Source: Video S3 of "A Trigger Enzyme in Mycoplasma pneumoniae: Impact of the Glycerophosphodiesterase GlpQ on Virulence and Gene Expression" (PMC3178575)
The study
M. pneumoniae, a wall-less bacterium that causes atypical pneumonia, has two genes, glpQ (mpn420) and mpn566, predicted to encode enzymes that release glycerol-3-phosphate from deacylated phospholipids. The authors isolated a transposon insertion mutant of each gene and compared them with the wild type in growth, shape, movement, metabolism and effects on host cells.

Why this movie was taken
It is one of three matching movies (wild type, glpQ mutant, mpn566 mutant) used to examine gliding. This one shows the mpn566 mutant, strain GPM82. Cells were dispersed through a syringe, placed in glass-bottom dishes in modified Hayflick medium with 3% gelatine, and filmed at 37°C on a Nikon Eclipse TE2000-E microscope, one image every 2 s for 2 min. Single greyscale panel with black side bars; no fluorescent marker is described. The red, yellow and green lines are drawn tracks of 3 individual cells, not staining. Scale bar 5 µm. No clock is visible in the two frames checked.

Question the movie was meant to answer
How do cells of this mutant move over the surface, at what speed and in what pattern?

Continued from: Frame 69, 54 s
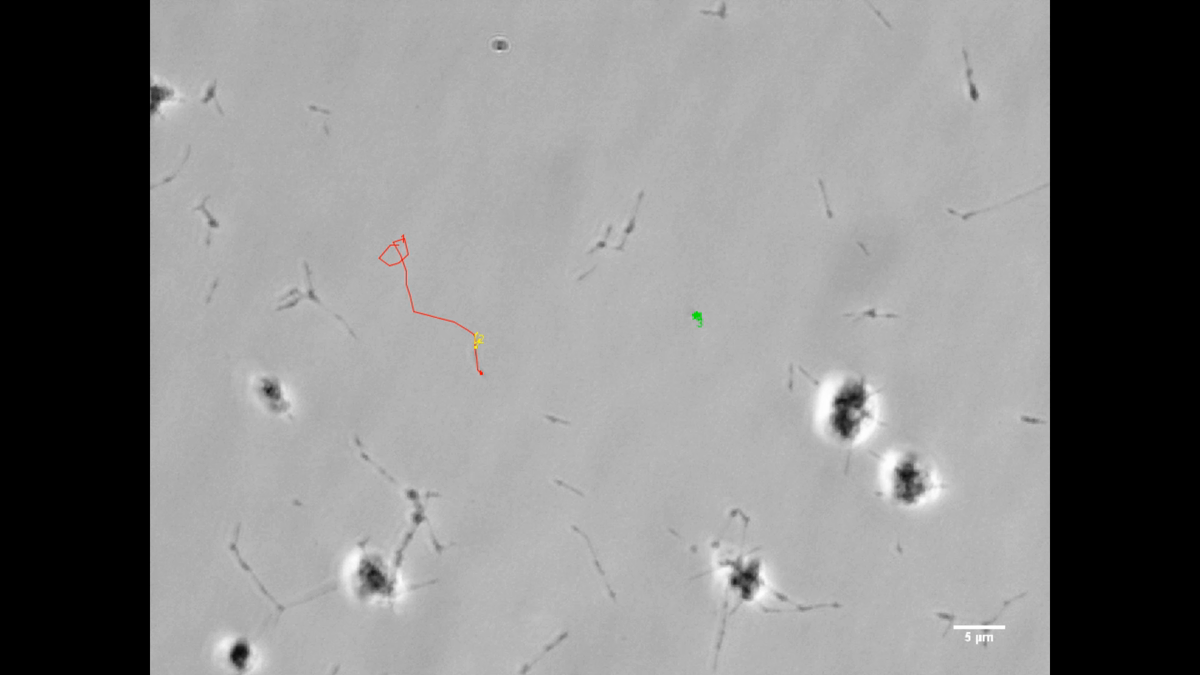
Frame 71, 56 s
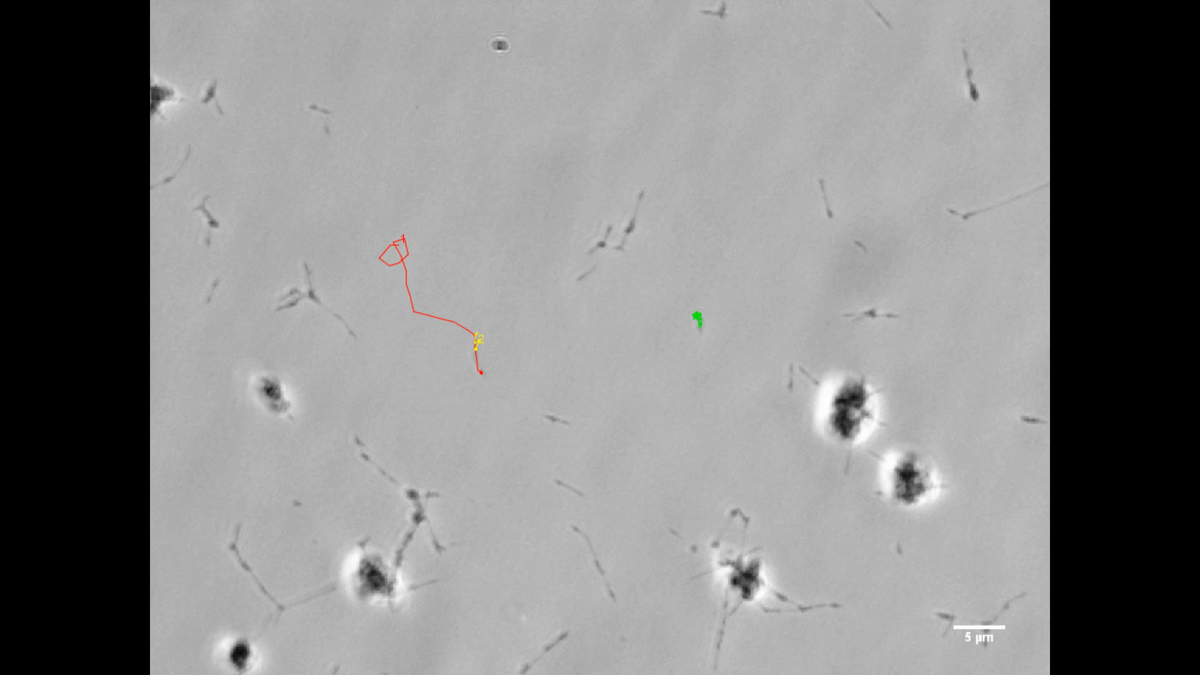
Cell 3 may be breaking out of its long hold. Its track now reaches about 0.7 µm from the centre of its cluster of earlier positions, with a faint trace of body just past the new end. That only just exceeds the swings it made before, and anchored neighbours do not shift with it. If real, the step is about 0.3-0.4 µm/s, slower than cell 1's runs, as though its adhesins were starting to release and let the motor make headway. The marks hide most of the cell, so another swing about one attached end would look similar; continued travel would separate the two.

The departing cell on cell 1's track stays stalled. Cell 2's mark keeps its extended position without clearly advancing, so a sustained start or pull is not supported. The small cell near the hazy patch shifts another 0.4 µm and its body has turned by about 25°. Its position varied by only about 0.1 µm from image to image while held, so this is a real short glide. Filaments and clumps remain anchored.

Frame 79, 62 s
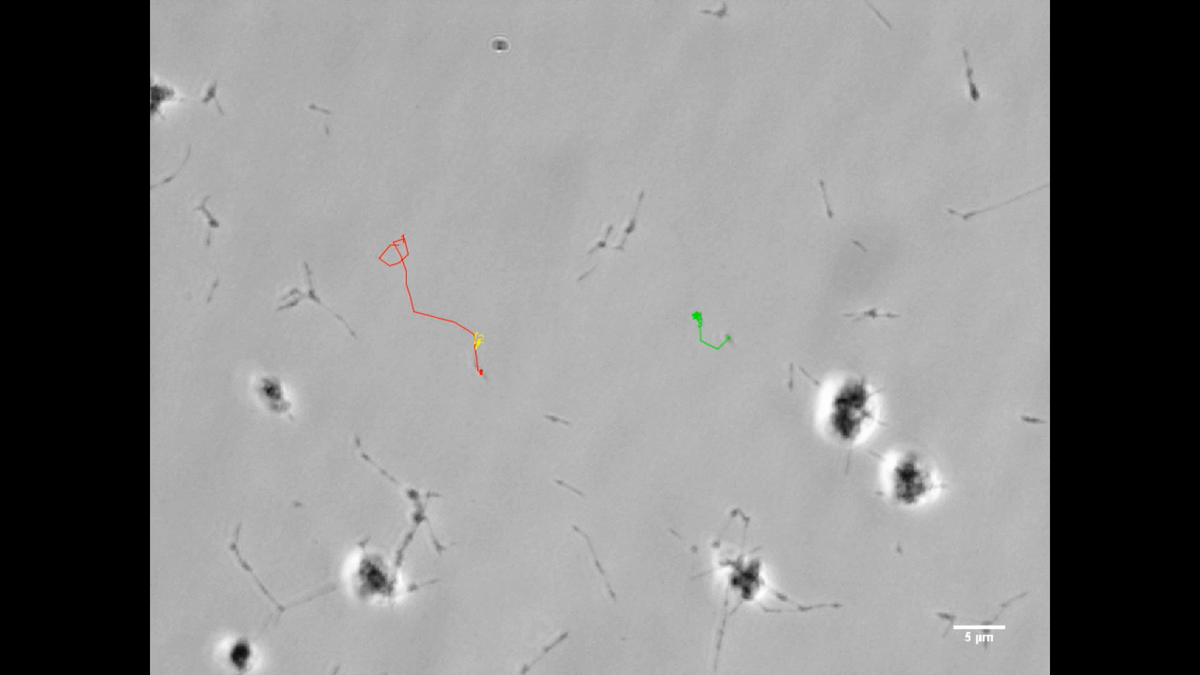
Cell 3 has broken free and is gliding, so the suspected release at 56 s was real: it ends about 3 µm from its 56 s position, too far for a body swinging about a fixed end. It travels about 5 µm in 6 s at roughly 0.8 µm/s, similar to cell 1's fastest steps. A cell held for nearly a minute can therefore reach full speed within a few seconds, so its motor was probably intact and limited by adhesins that would not let go.

Cell 3 also turns twice, each by about 60-70° and in the same sense, like cell 1's early loop. At the first turn its faint body already lies nearer the next heading than the last one, which suggests that the cell reorients first and then glides; at the second the body lies between the two headings, and the mark covers part of it.

The departing cell on cell 1's track stays stalled, and cell 2 and the clumps remain anchored. The small cell near the hazy patch keeps the place it reached, about 1 µm from its start, so it made one short hop and is held again.

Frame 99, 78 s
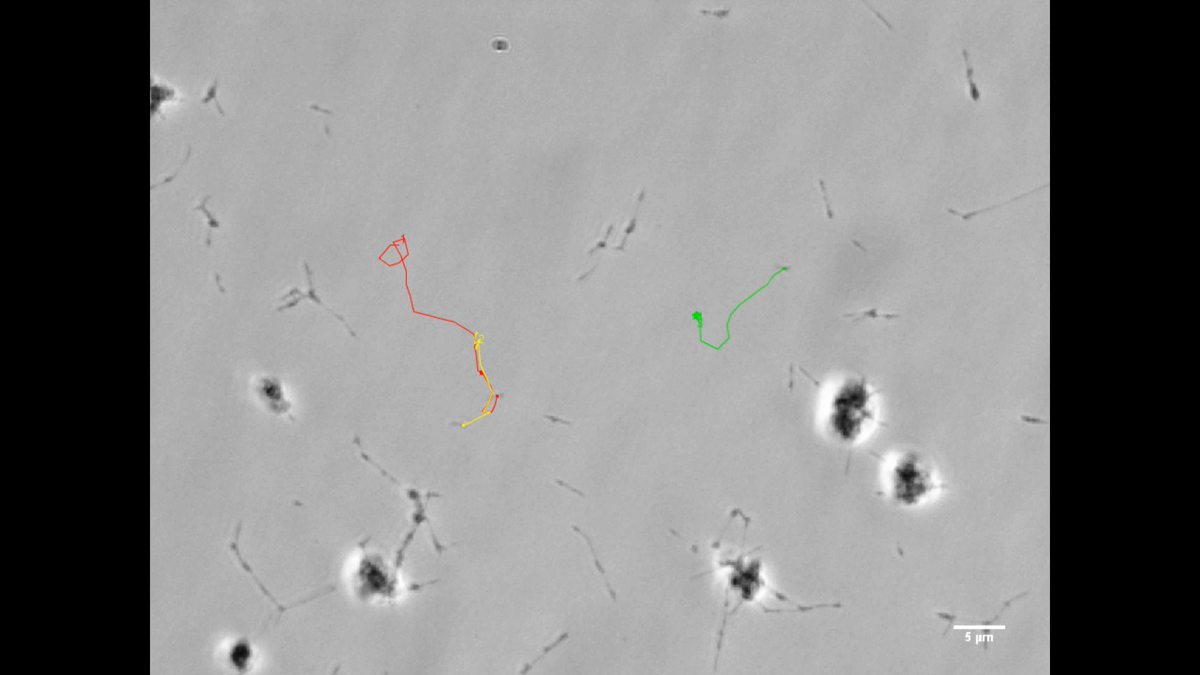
All three tracked mutant cells now glide, so the long holds of cells 2 and 3 were pauses, not failed motors. Cell 3 advances about 9-10 µm at roughly 0.6 µm/s in a smooth, gently curving run, with almost all its travel becoming displacement.

Cell 2 leaves its site, and the stalled cell on cell 1's track restarts, both within the first 2 s. Cell 2 closes the gap in two fast steps of nearly 2 µm each, about 0.9 µm/s, and then the two share a path of about 3-4 µm before parting on headings about 140° apart. Just before they part, a slender body points along the heading that cell 1's track takes next. They were probably in brief contact or following one another until their organelles pulled them apart. Release of a shared link could explain their nearly simultaneous start, but no link is visible, and their overlapping marks could again have exchanged identities.

The short cell beside the branched group, held for about a minute, swings to a new orientation and shifts under 1 µm, more like pivoting around a held end than gliding so far. The clumps stay anchored.

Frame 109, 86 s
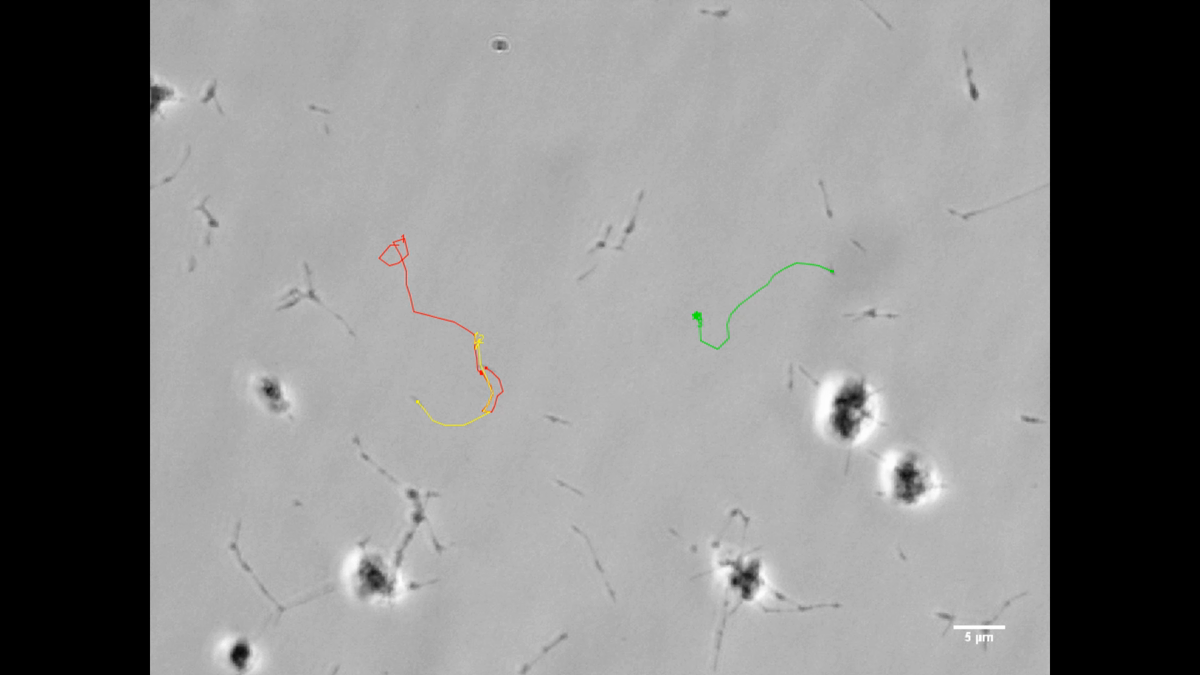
All three tracked mutant cells keep gliding, mostly in smooth arcs. Cell 3 covers about 4.8 µm at roughly 0.6 µm/s and swings some 50° without visibly slowing. It now bends opposite to its first two turns, so turning sense is not fixed in a cell; shifting organelle alignment or body flexing is a likelier steer than a permanent bend.

Cell 2 arcs through about 5.4 µm at 0.6-0.7 µm/s, so a cell held for over a minute can sustain full speed once released. The cell on cell 1's track, slightly slower at about 0.5 µm/s, curls the other way and returns to its earlier stall site, losing displacement again. The two move farther apart with no visible link, so any tether has probably gone.

The short cell beside the large branched group, which had stood still for about a minute, breaks away and loops back toward the left edge, travelling about 3.7 µm. The pivot at 78 s was therefore the start of a run, the third case of a long-held cell restarting. Clumps and filaments stay anchored.

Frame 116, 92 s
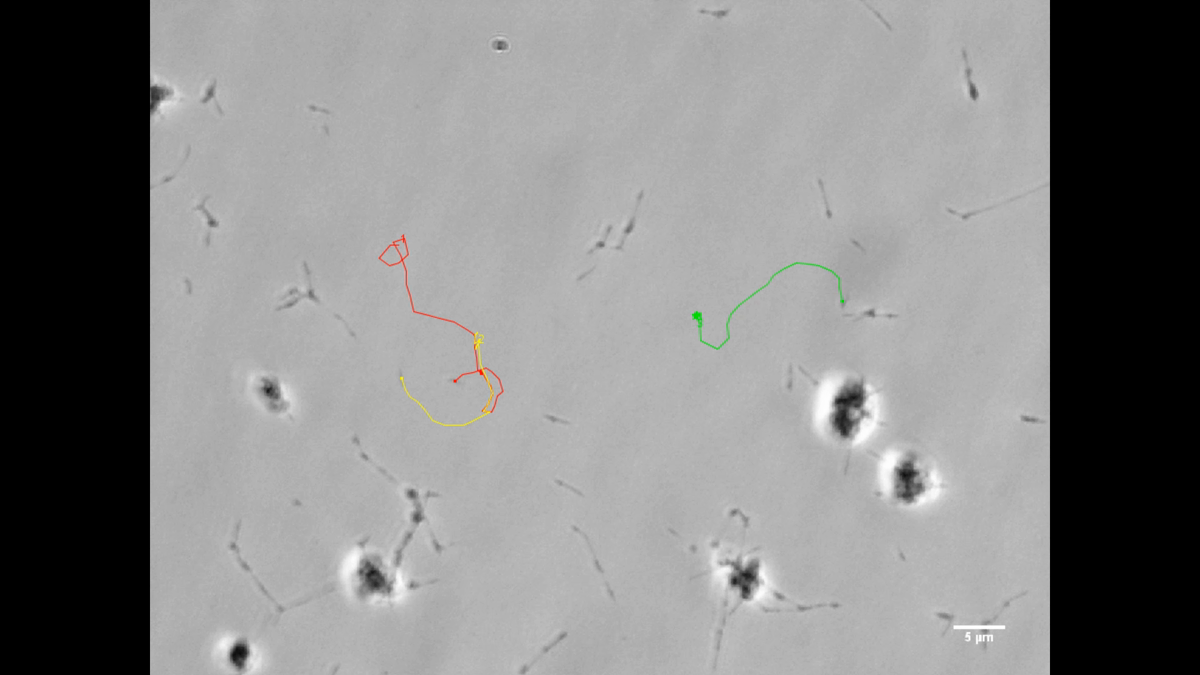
All three tracked mutant cells keep gliding, at about 0.5 µm/s each and a little slower than before, so released cells sustain their movement. Cell 3 covers about 3.3 µm and turns by about 75° without pausing, bringing its tip close to a stationary three-armed group. At 88 s its faint body already points along the new heading before the track follows, further support for the body reorienting first and then gliding. Whether it stalls on contact, as at the earlier encounter, cannot yet be told.

The cell on cell 1's track passes straight through its former stall site and runs on for nearly 3 µm. That site is therefore not a permanent trap, and the earlier stall more probably reflected the cell's adhesin state or drag from cell 2. Cell 2 extends its arc by about 2.8 µm, turning in the same sense.

The short cell near the left edge glides another 2 µm, confirming untracked gliding there. Clumps and filaments stay anchored.

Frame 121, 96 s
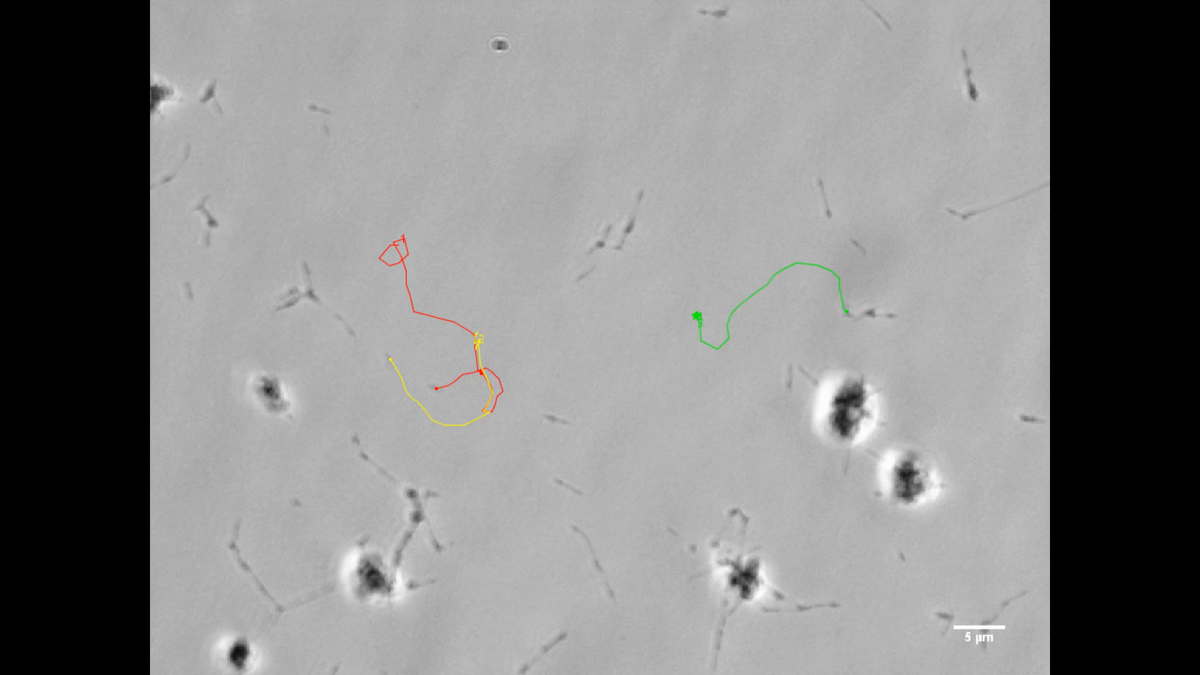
Cell 3 reaches the tip of the stationary three-armed group and stops there, which begins to answer whether it stalls on contact. It advances about 1 µm in the first 2 s, at its earlier speed, then only about 0.2 µm in the next 2 s, while the group does not visibly move. Its leading organelle probably pulls against the neighbour or binds its surface, as may have happened when cell 1 met cell 2. A pause from slow adhesin release that happens to coincide remains possible after one short step.

The other two tracked cells keep gliding about 2 µm each, averaging roughly 0.5 µm/s, so cell 3's halt is local. Cell 2 advances only about 0.5 µm and then about 1.6 µm as its arc straightens, suggesting an uneven grip-and-release cycle, although mark placement adds to the variation. The cell on cell 1's track heads on through open space. The short cell near the left edge slows to less than half a micrometre, another mutant cell pausing after a run.

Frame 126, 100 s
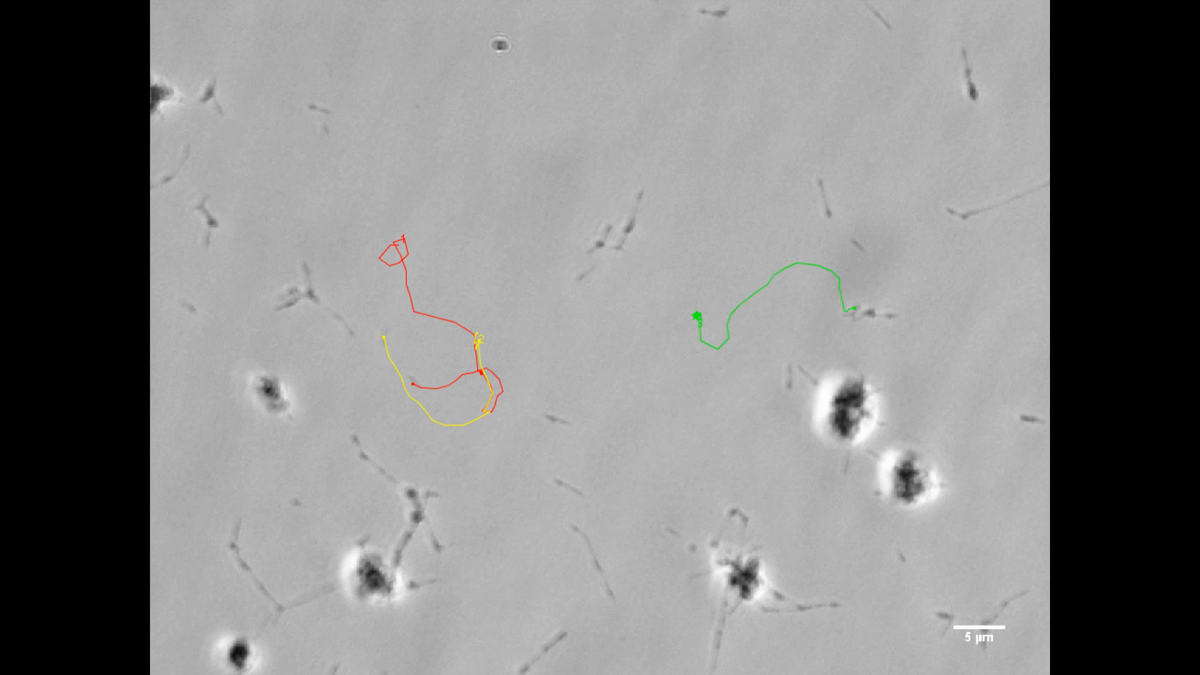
Cell 3's contact with the three-armed group now looks more like a slow redirection than a firm stop. It creeps about 0.3 µm in the first 2 s, then about 0.6 µm in the next, turning by roughly 100° so that its track runs alongside the group's near arm, while the group stays put. Its organelle was probably deflected by the neighbour and found grip beside it. The body overlaps the arm, so a swing around a held end remains possible.

The cell on cell 1's track glides about 2.4 µm at 0.6 µm/s, curving gently toward cell 2's earlier path. Cell 2 gains about 2.1 µm, nearly all in the second step, yet its faint body already lies ahead of the mark at 98 s. Its unevenness therefore partly reflects mark placement, weakening my grip-and-release suggestion. The short cell near the left edge resumes, moving about 1.5 µm while its body swings some 40°, so its pause was brief. Clumps stay anchored.

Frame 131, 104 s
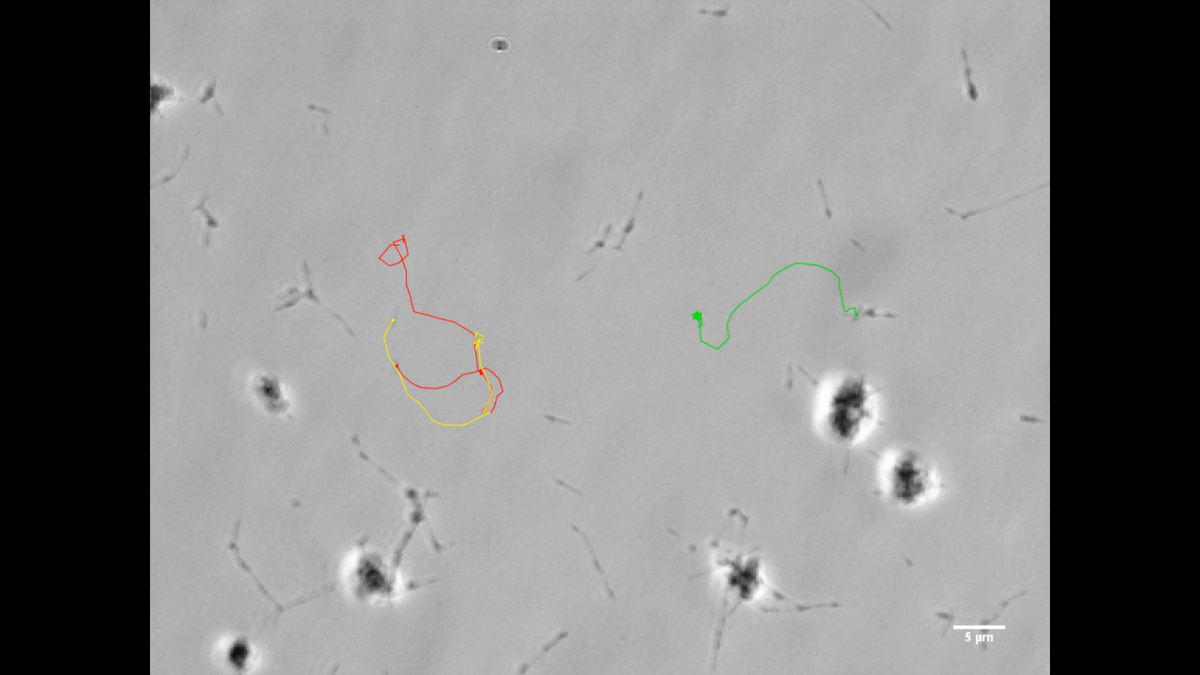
Cell 3 is still held at the three-armed group, while the other two tracked cells keep gliding, so contact again restrains one cell without affecting the rest. Cell 3 hardly moves for 2 s, then shifts about 0.6 µm, with its track bending sharply back toward the near arm. Staying within about 1 µm, it looks more like a body swinging around a held end, which weakens my earlier reading of a redirected glide.

Cell 2 advances about 1.9 µm and turns a further 40-50° in the same sense, with a faint body ahead of its mark pointing along the new heading. The cell on cell 1's track covers about 2.5 µm at 0.6 µm/s and reaches cell 2's old path without slowing. It now bends opposite to its curl at 78-86 s, more evidence that a cell's turning sense is not fixed.

The short cell near the left edge glides about 2 µm, its body swinging roughly 45°. Clumps stay anchored.

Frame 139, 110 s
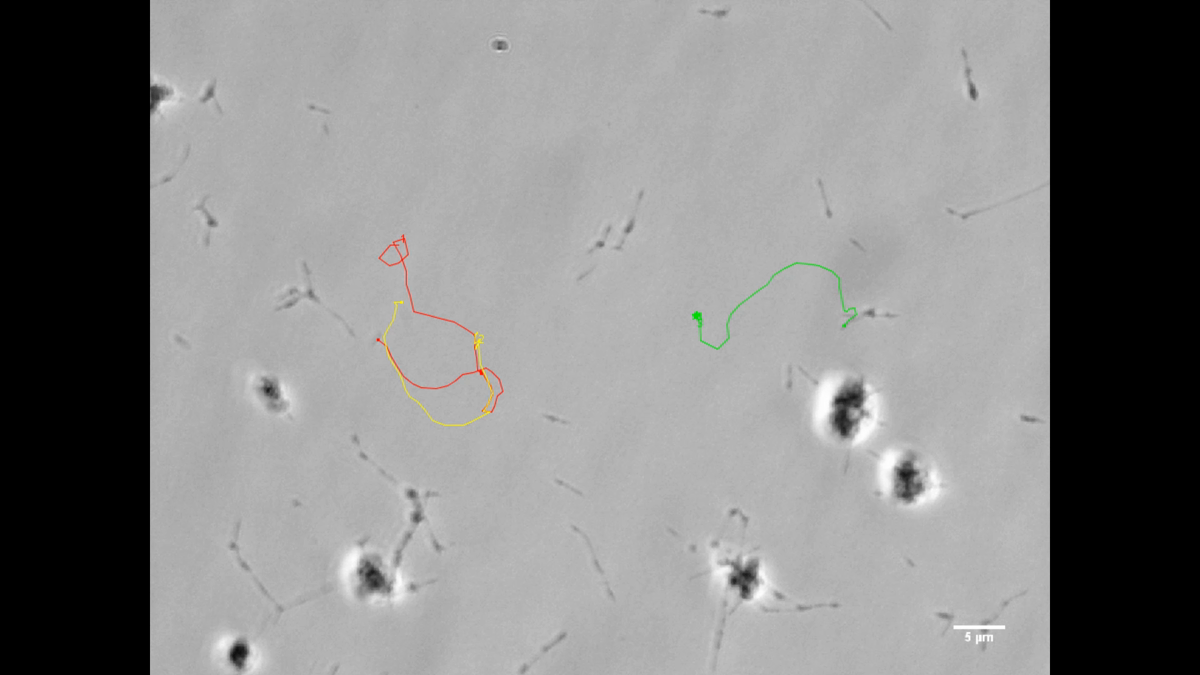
Cell 3 is pulling away from the three-armed group, so contact held this mutant cell for about 12 s rather than trapping it. It moves about 1.6 µm along a nearly straight line, in successive 2 s steps of roughly 0.4, 0.5 and 0.7 µm. Its faint body already pointed this way at 104 s, so the swing I described then now looks like reorientation before escape. The gradual speeding up suggests that its organelle found fresh grip on the glass while its contacts with the neighbour released, though the molecules cannot be seen.

The cell on cell 1's track glides about 3 µm at 0.5 µm/s, briefly along cell 2's old path before diverging, so it is not bound to follow a trail. Cell 2 gains only about 2.2 µm and turns sharply in the same sense as its arc, ending with a short step, perhaps a slowdown. The short cell near the left edge shifts nearly 3 µm as its body rotates, consistent with a curved glide. Clumps stay anchored.

